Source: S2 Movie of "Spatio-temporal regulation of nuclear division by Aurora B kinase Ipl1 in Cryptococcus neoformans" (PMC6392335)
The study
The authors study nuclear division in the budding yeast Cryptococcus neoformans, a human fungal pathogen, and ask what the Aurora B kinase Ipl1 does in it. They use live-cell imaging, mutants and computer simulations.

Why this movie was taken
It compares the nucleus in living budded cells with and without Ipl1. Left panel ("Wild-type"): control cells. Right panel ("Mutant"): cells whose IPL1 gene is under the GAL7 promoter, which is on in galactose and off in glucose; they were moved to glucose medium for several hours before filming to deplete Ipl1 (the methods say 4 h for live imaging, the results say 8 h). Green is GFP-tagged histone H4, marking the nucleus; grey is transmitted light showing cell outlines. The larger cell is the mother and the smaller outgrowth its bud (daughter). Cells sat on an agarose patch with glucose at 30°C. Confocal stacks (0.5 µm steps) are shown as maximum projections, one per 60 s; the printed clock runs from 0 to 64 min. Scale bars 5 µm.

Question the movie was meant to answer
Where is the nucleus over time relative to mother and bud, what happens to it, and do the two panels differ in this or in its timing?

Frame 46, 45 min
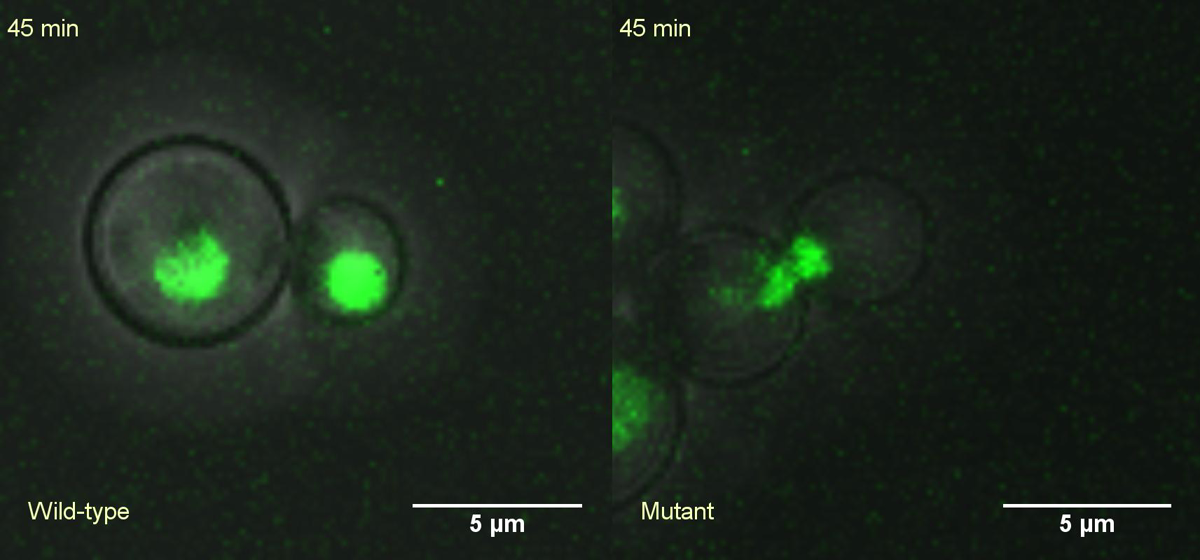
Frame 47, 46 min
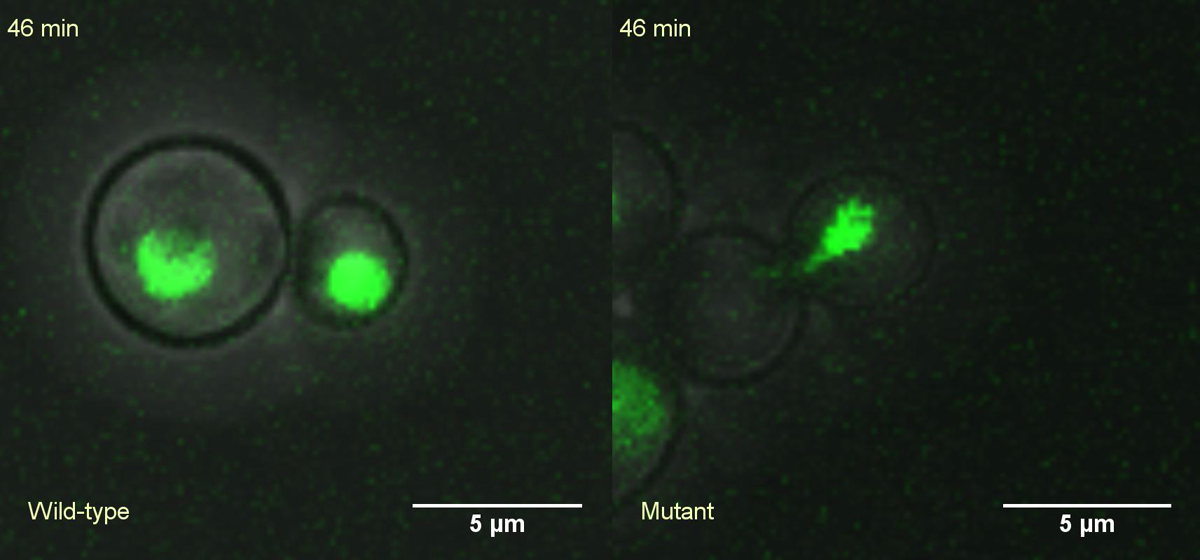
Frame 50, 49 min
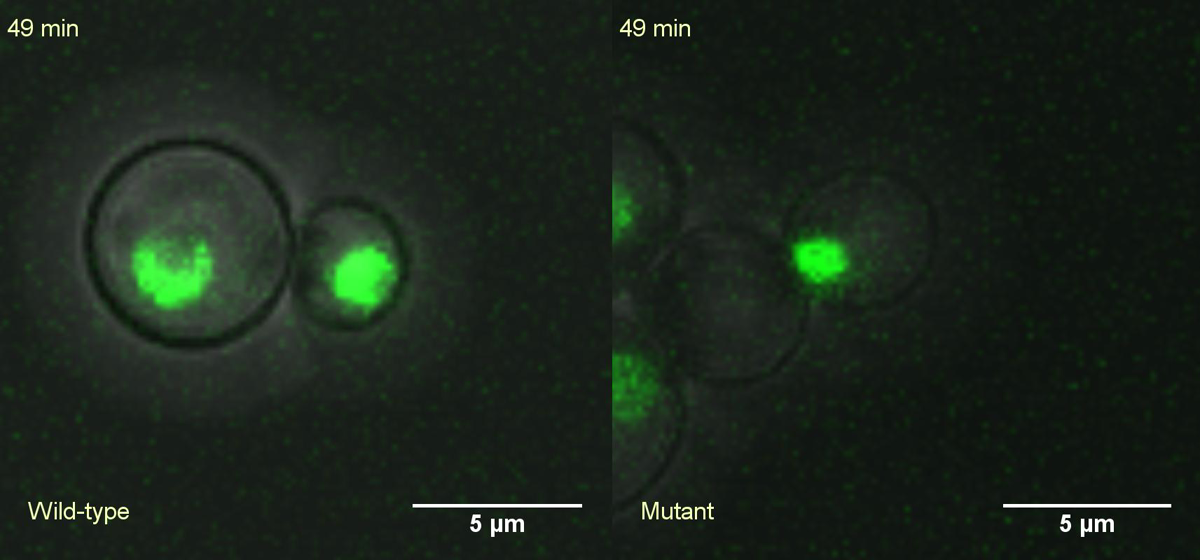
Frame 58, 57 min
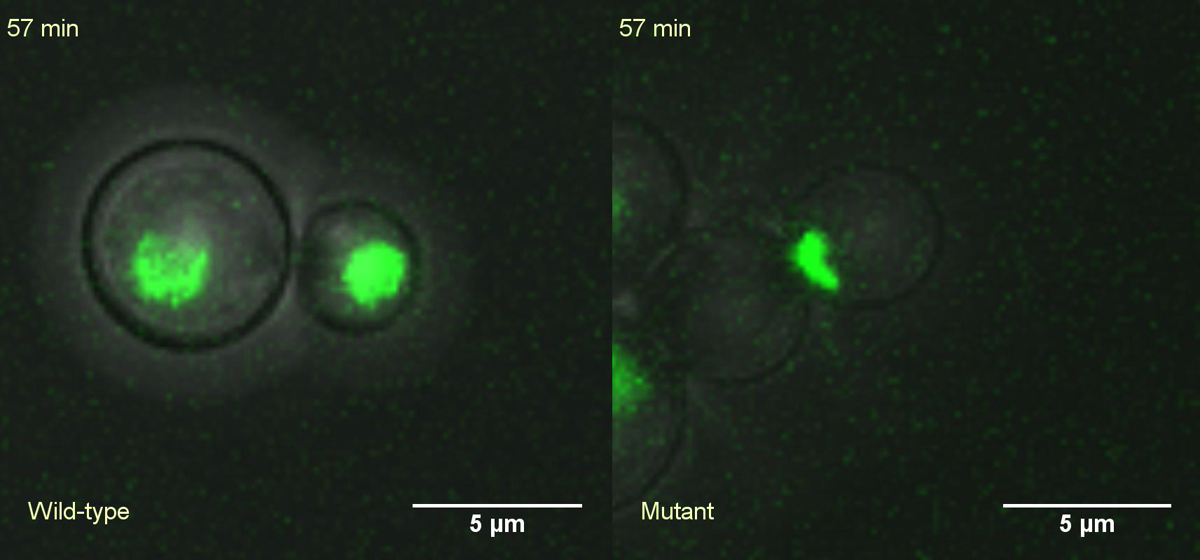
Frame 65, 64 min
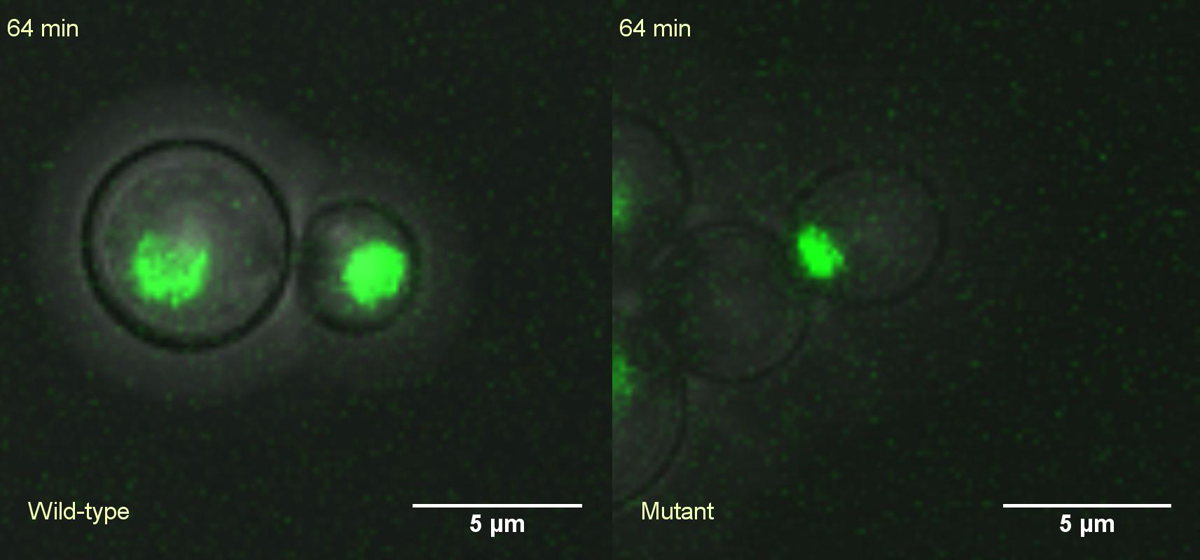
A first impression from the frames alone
The undivided genome stays pinned just inside the bud neck for about 17 minutes while it keeps changing shape. Seen: after transfer the compact histone H4 mass stays against the base of the bud from 47 to 64 min. It changes among oval, notched, bent-bar and wedge shapes without moving to the bud's centre, returning to the mother or splitting. The wild-type sets, by contrast, wander by up to about 1 µm per minute after division. Inference: this looks less like a lack of force than like balanced or anchored forces. Spindle poles may be held on both sides of the neck, or the chromatin may be attached to microtubules from one side only, so that it is pulled toward the mother as one block. Aurora B's known role in correcting attachments makes the one-sided case plausible, but a collapsed spindle tethered at the neck would look the same.

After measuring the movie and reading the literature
Undivided chromosomes stall just inside the bud
In the one yeast cell filmed short of the kinase Ipl1, all the visible chromosomes entered the bud late, slipped back to its entrance and stayed there undivided until the movie ended; the paper already shows this end state, but not how long it lasts.

In this yeast the nucleus normally leaves the mother, enters the bud and divides there. The question was whether chromatin lacking Ipl1 (Aurora B) is pinned at the bud neck, and whether that means opposed or one-sided pulling. The cause cannot be tested here: there are no spindle, pole or kinetochore markers, and only one depleted cell.

In that one cell the stall is real. From 47 to 64 min the undivided H4 mass sits 0.57±0.13 µm to the bud side of the neck and, from frame 49, moves about 0.14 µm per minute at any threshold. The mutant frames neither drift nor repeat. Its shape changes slowly, and saturation hides inner detail.

Two results went against the first reader. First, the wild-type contrast is weak. Its separated sets move fast only until frame 47, then are as still as the mutant (0.15-0.17 µm/min), and frames 56-65 of that panel are one repeated image. The wild-type chromatin also waits undivided just inside the bud, for about 4 min, at nearly the same distance from the neck. Second, the mutant mass did approach the bud centre. At frame 47 it lay 1.63 µm past the neck, and two minutes later 0.60 µm. Leading edge and brightest part both retreated, so the whole mass came back.

The best account (about 55%, inferred) is a long pre-anaphase stop near the normal division site: position, compaction and orientation resemble wild type or the paper's model. The recoil counts against a simple stop and for an active hold (about 25%). A collapsed spindle (about 12%) fits the altered microtubules the paper reports. One-sided attachment remains untested. Some depleted cells in the paper finished anaphase as late as about 63 min, so this stall may not be permanent.

The source paper already reports unsegregated nuclei at the junction, cites this movie, and prints what appears to be this cell at 50' and 60'. It counts clustered kinetochores stuck at the neck in 26% of depleted cells. Its neck-distance plot has only mother-side values. A later study gives 6-7 min from neck to segregation in wild type, so at least 17 min is long. What remains is a dwell time and one recoil in one cell, worth checking in other depleted cells with pole and kinetochore markers. No other movie here can test it.

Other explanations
1. Active hold, by opposed pulling or a tether to the mother side (about 25%, raised after). For: whole-mass recoil of about 1 µm in 2 min, tight lateral position (±0.11 µm), small steps. Against: one event in one cell; late wild-type sets are equally still; the resting place is near the normal one. One-sided (syntelic) attachment is a sub-case that H4 alone cannot test.
2. Collapsed or monopolar spindle resting at the neck (about 12%). For: short or altered microtubules and kinetochore clusters stuck at the neck after Ipl1 loss. Against: the mass had crossed the neck in about 3-4 min, so transport worked then.
3. Passive wedging or flattening at the neck wall (about 6%). For: long axis parallel to the neck plane; trailing edge at the neck within blur. Against: it was fully past the neck at frame 47 and came back.
4. Sick cell or light damage (about 2%). For: no division by the end. Against: the bud outline is kept and the mass stays bright. Not tested otherwise.
5. Display artefact: rejected for the mutant half, true of the wild-type half from frame 56.

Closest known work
Nearest: PMC6392335, the source (opened, read in passages). Same: undivided nuclei at the junction and neck-stuck kinetochore clusters after Ipl1 depletion. Left as new: only the dwell (at least 17 min), the steadiness and the one recoil, in one cell.
- PMC11142667 (CnSlu7; opened in passages): live GFP-H4; wild-type 6-7 min from neck to segregation; knockdown divides at the neck or in the mother, or stays undivided in the mother. Differs: no undivided mass held in the bud in passages read.
- PMC11774493 (shugoshin; opened in passages): drug-induced metaphase arrest with an undivided nucleus. Differs: microtubule drug, no position over time in passages read.
- PMC11175454 (Mps1/Mad1/Mad2; opened in passages): metaphase arrest with short spindles on Mps1 overexpression. Differs: no Aurora B loss.
- PMC6034078 (Sad1; opened in passages): normal pole and kinetochore layout; no neck stall in the passage read.
- PMC6509284 (search result only): Aurora B and bi-orientation in baker's yeast, background only.

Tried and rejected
- Drift or repeated frames as cause of the mutant's stillness: rejected.
- Threshold choice: stall and recoil hold at three or four thresholds.
- Recoil as a tail-shape effect: I first listed this as a rival; a check rejects it, since the leading edge and brightest part both retreat.
- Wild-type contrast over the whole stall: rejected.
- Large shape change each minute: not supported; shape noise could not be calibrated on a fixed object.
- Background jump at frame 55 as cause of the stall: the mass does not shift there.
- Replication: no suitable movie.
- Not possible here: markers, microtubule removal, more depleted cells, frames after 64 min.

